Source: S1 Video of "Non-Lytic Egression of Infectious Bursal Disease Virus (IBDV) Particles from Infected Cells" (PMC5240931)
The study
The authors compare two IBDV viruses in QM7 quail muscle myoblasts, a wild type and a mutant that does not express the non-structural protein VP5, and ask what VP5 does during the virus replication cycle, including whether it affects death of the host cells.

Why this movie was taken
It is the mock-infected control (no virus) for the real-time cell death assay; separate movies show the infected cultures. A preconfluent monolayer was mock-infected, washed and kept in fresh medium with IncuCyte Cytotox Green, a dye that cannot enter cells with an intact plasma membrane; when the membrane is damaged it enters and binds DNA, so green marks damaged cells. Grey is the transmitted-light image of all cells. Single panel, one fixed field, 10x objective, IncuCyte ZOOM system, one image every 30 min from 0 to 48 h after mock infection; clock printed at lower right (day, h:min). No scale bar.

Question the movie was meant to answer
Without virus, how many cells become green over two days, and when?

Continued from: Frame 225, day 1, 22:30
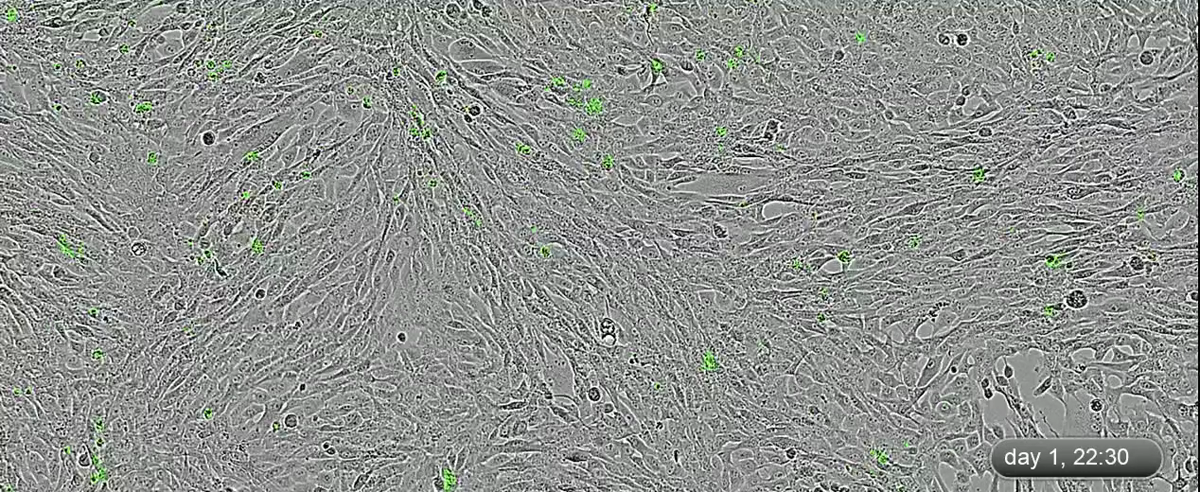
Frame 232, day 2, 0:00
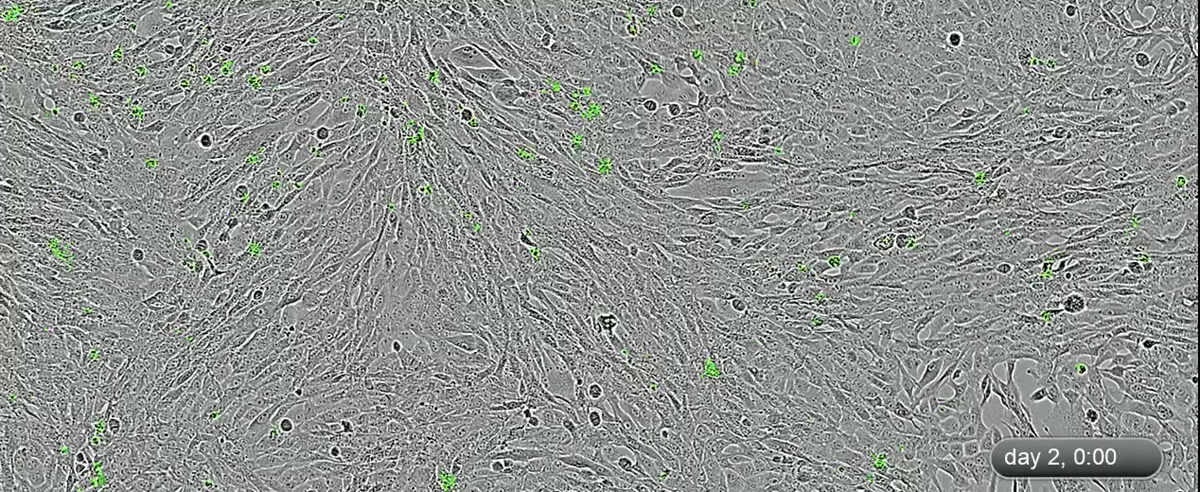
Membrane failure speeds up at the end of the recording, although it stays scattered: dye-positive spots rise by about a third or more in the last hour and a half, from roughly fifty to somewhere between sixty-five and eighty, remnants included. The older remnants stay nearly as bright and large as before, so this is not simply a stronger signal. Many additions lie in the upper-left sheet, where at least one dark clump that excluded Cytotox Green at 22:30 was positive by 23:30, so part of the rise is probably delayed rupture of cells already breaking down.

By the lower-right gap, a small clumped cell excluded the dye at 22:30 but was positive from 23:00, so its shape again failed before its membrane. The clumped central cell was shrunken, dark and broken up by 0:00, still dye-negative, which favours slow apoptotic breakdown over mitotic arrest. The unusually large cell remains round, coarse and dye-negative, still unresolved.

Rounded cells are about as scarce as at 22:30, so slower mitosis remains possible. In the right-hand stream, two large, touching rounded bodies appeared by 23:30 beside a positive remnant; by 0:00 one was crinkled with small dye-positive specks inside, so it is more likely dying than a daughter. Near the upper right, the long-rounded cell is still round and dye-negative after more than eight hours.

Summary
QM7 myoblasts kept multiplying and filling open space for two days without virus, while scattered cells died. At 0:00 they were flattened spindles in aligned streams with wide gaps between them; most of that first view left the field by 2:00, so the later history belongs largely to other cells of the same culture. Division was supported by dye-negative cells that rounded and became tight pairs, often within 30–60 minutes, and then probably respread. The left-hand and upper-central gaps were nearly closed by day 1, 2:30, and only a small lower-right gap remained at day 2, 0:00; migration probably helped.

Death usually followed a different order: a cell shrank or broke up while its membrane still excluded Cytotox Green, then turned positive. This fits apoptosis with secondary membrane rupture, though the dye cannot prove it. Neighbours usually stayed intact. Positive spots held near a dozen through day 0, 18:00, rose slowly from about 22–24 h, faster after 34 h, and most steeply in the last one to two hours. Crowding, ageing medium and the larger number of cells could all contribute.

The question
Few cells become positive without virus, mostly late. Approximate counts, remnants included, are one to two dozen at 0:00, a dozen at 18:00, twenty at day 1, 2:30, the high twenties at day 1, 10:00, around forty at day 1, 16:00, fifty or slightly more at day 1, 22:30, and sixty-five to eighty at day 2, 0:00. This is a small minority of the many hundreds of cells present: dye covers about 1% of the field at 48 h, against roughly a quarter or more in the two infected movies. The late rise is scattered rather than a wave across the sheet, but the recording ends while it is under way.

The movie answers timing and pattern clearly, but number only partly. Remnants persist or fade, one cell can give several spots, about three quarters of the starting field was lost, and total cells were not counted. Alone, it cannot show what IBDV or VP5 does.

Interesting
1. Membranes fail late. One clumped cell excluded dye for about six hours, a central one stayed clumped and dye-negative for about twelve, and another fragmented almost without signal, so dye counts probably lag behind or miss deaths. I am fairly sure of the order, less of apoptosis. A caspase-3/7 reporter with the dye, with and without caspase inhibitor, would test it.

2. One unusually large cell, probably the same throughout, rounded and flattened repeatedly without visible cleavage, ending round, coarse and dye-negative. It may be polyploid and failing mitosis, or dying slowly; my confidence is low. Two other large cells in that stream also rounded for hours, one then dividing unevenly or failing and the other fragmenting. Live histone and membrane labels would distinguish these.

3. At day 2, 0:00, positive spots look denser in the upper left and near where the central streams converge than in much of the lower centre, and many of the last additions are in the upper left. In epithelial monolayers, cell extrusion correlates with alignment defects [PMC10112887]; whether myoblasts do the same is a guess. Here, local density or drifting remnants could explain it; my confidence is low. Mapping new deaths against cell orientation and density, then repeating on patterned substrates, would test it.

